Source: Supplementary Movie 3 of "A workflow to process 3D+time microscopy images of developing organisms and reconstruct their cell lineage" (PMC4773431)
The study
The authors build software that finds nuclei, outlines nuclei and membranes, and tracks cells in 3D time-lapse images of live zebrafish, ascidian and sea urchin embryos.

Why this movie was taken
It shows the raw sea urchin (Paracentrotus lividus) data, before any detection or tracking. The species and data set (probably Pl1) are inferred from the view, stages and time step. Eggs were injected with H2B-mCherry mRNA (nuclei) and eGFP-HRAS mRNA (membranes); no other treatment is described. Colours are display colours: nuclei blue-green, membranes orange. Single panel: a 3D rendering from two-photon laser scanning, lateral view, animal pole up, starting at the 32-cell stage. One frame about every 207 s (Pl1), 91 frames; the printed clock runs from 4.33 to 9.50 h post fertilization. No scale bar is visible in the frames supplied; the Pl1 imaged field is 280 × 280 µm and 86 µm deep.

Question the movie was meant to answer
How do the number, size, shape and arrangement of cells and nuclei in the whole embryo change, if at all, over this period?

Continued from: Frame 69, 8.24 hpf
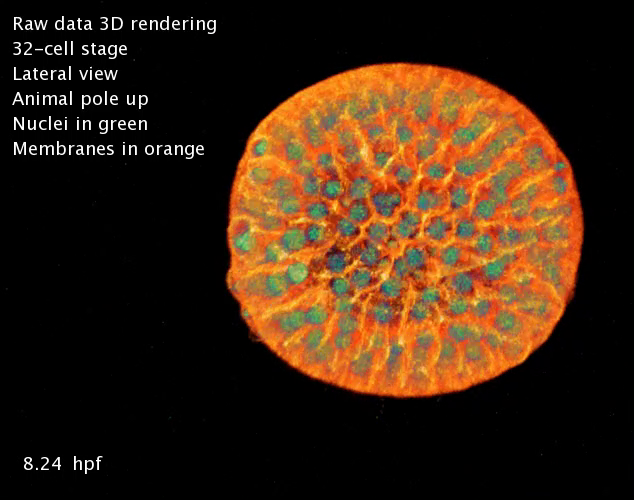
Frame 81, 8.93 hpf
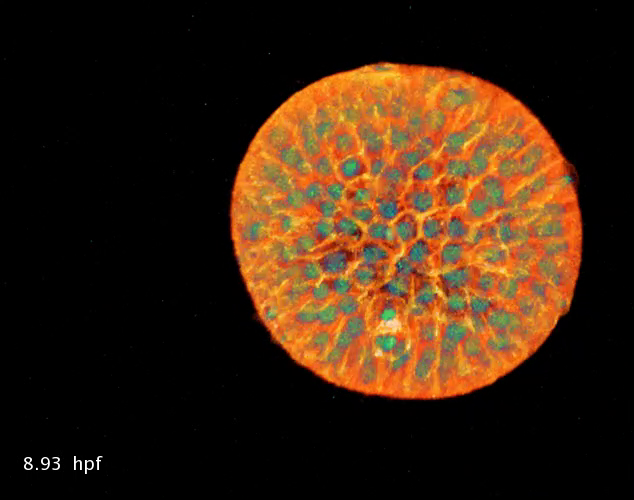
The embryo begins another division round mainly as a local patch rather than an embryo-wide wave. The bright left-flank nucleus was indeed in prophase: its cell aligns a plate by 8.36 hpf and has separated its chromosomes by 8.41, when about ten condensed or separating H2B bodies crowd that flank. Its neighbours go on dividing to 8.59. That is about 85 min after this flank last condensed, against 55 before, so the cycle has lengthened again. These are probably mostly veg1 descendants, and shared ancestry could keep them in phase.

Elsewhere, scattered cells divide alone. A rounded right-hand cell forms a plate by 8.59 and separates its chromosomes by 8.70. An animal-side cell left of centre holds a flat plate at 8.70-8.76 and has upper and lower chromosome sets by 8.82. A vegetal-central cell does the same over the same interval. From 8.87 intense eGFP-HRAS lies between the vegetal-central sisters, and a weaker band separates the right-hand pair at 8.82, probably new cleavage membrane gathering there.

Most central nuclei stay diffuse, although their last divisions were near 7.1-7.6, so their interphase is also extending. The flank's nuclei relax by 8.93 and the embryo rounds slightly without enlarging: division still adds smaller cells to the same sheet.

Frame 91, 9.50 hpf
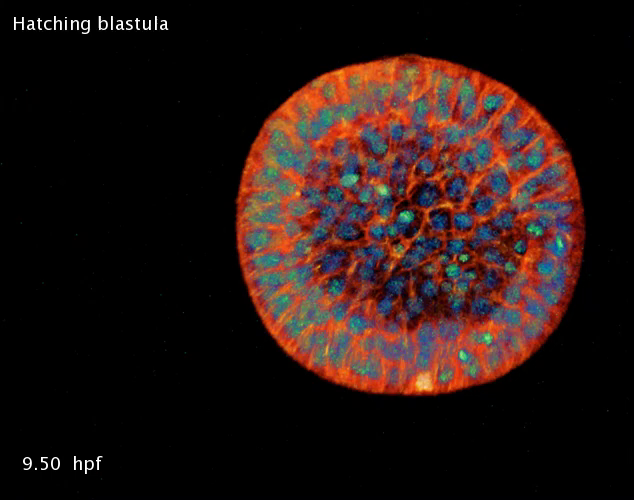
The embryo reaches the labelled hatching-blastula stage as a sheet of small, mostly interphase cells, with division now sparse and local. The vegetal-central sisters' nuclei relax by 9.05 hpf and the intense eGFP-HRAS between them disappears, consistent with transient cleavage-membrane accumulation. In the vegetal-right part of the sheet one cell condenses near 9.0 and becomes two by 9.16; a second condenses by 9.27, keeps coarse, unseparated chromatin to 9.44 and splits by 9.50. A right-flank cell condenses its chromatin by 9.22, rounds around a broad plate at 9.33 and separates it into upper and lower sets by 9.39. Just beside it, another cell condenses at 9.33, so small mitotic clusters persist.

By 9.50, tall, radially walled rim cells frame polygonal central cells, as expected of one epithelial layer curving around a blastocoel. A frame-wide drop in eGFP-HRAS signal helps expose this view, so it need not be a sudden rearrangement. Several small, bright H2B bodies are clear centrally from 9.33; they could be late-mitotic chromatin, condensed nuclei of dying cells or deeper nuclei seen through the sheet, and similar pale bodies appeared briefly there earlier.

The embryo's projected area has changed little since about 6.6 hpf, so recent divisions have packed more, smaller cells into the same sheet. Hatching itself, which in P. lividus depends on a secreted enzyme that ruptures the fertilization envelope (PMC9664562), is not visible.

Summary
The sea urchin embryo partitions its egg cytoplasm into ever smaller cells and binds them into an epithelium. At 4.33 hpf its blastomeres are large and rounded, with open clefts between them. Division waves follow, in which H2B condenses, aligns and separates before eGFP-HRAS membrane walls off the daughters. The early waves (4.56–4.96, 5.25–5.60 and 5.88–6.5 hpf) are staggered but cross the visible embryo, while probable micromere descendants at the vegetal pole keep their own schedule. Later rounds are mosaic (6.8–8.1 hpf), then local and sparse (8.2–9.5 hpf).

At first, dividing cells round up and reopen clefts, then flatten together in interphase, probably as cortical tension falls and adhesion recovers. From about 6.17 hpf, many cells divide within a polygonal sheet, mostly adding neighbours in its plane. By 9.50 hpf, tall rim cells with radial walls frame small polygonal cells, consistent with one layer around a blastocoel. Zygotic control, added gap phases and hatching are known from other work and were not seen here.

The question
The movie answers this partly. Cell number clearly rises and cell size falls (compare 4.33, 5.37, 6.17, 7.26 and 9.50 hpf). The embryo's projected area swells with each early wave and grows about 17% between the interphases at 5.08 and 6.63 hpf, then falls by about 4% to the end. Cell volume is broadly conserved in other P. lividus embryos (PMC5133568), so the rise probably reflects cavity expansion or flatter cells. Cells change from loose spheres to polygons, and rim cells become tall and radially walled (9.50). Central interphase nuclei shrink to about half their early diameter (5.1 against 9.3 hpf), cycling between diffuse and condensed forms; 5.37 and 6.17 show many plates, 7.26 mixed phases, and 9.50 mostly interphase. Arrangement shifts from tiers to a smooth, rounded sheet.

Total counts, volumes and the far side remain unknown from this rendering, because the imaged depth is 86 µm, cells overlap in projection, early nuclei are barely detected and both signals fluctuate frame-wide (H2B almost vanishes for one step at 7.84). Single-cell histories need 3D tracking.

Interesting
1. Left-flank cells lead or co-lead successive rounds, but not as one lineage. An animal-side mesomere leads at 4.56; its daughters and a left veg1 cell condense at 5.25; from 5.88 the leaders are probably that veg1 cell's descendants (5.88, 6.8–6.9 and 8.24–8.36 hpf), as a lineage map of the same embryo labels them. Cells on the right flank co-lead at 5.25, 5.88 and 6.86. The pattern is fairly sure, its cause unknown: shared ancestry, an embryonic axis, uneven illumination or chance are all possible. In other P. lividus embryos, daughter and mother cycle lengths were uncorrelated (PMC5133568). Lineage trees from several embryos mounted in different orientations, with axis markers, would separate these.

2. The left veg1 flank's cycle lengthens from about 38 to 55 and then 85 min. A rising nuclear-to-cytoplasmic ratio could slow the cycle, but the movie gives no direct support: central nuclear diameter falls roughly in step with the spacing between neighbours, staying near half of it throughout. Lengthening is fairly sure; the ratio is rough, because only surface faces are seen. Segmented volumes, altered ploidy or cytoplasm removal would test it.

3. Mitotic rounding opens deep clefts until about 6.11 hpf, but many cells look polygonal at metaphase by 6.17. Stronger adhesion or hyaline-layer attachment may constrain them. Confidence is low to moderate: smaller cells bulge less by geometry, the embryo is still swollen at 6.17, and some later cells still round (6.52 and 6.86). Junction ablation, or weakening cadherin or the hyaline layer, would test this.

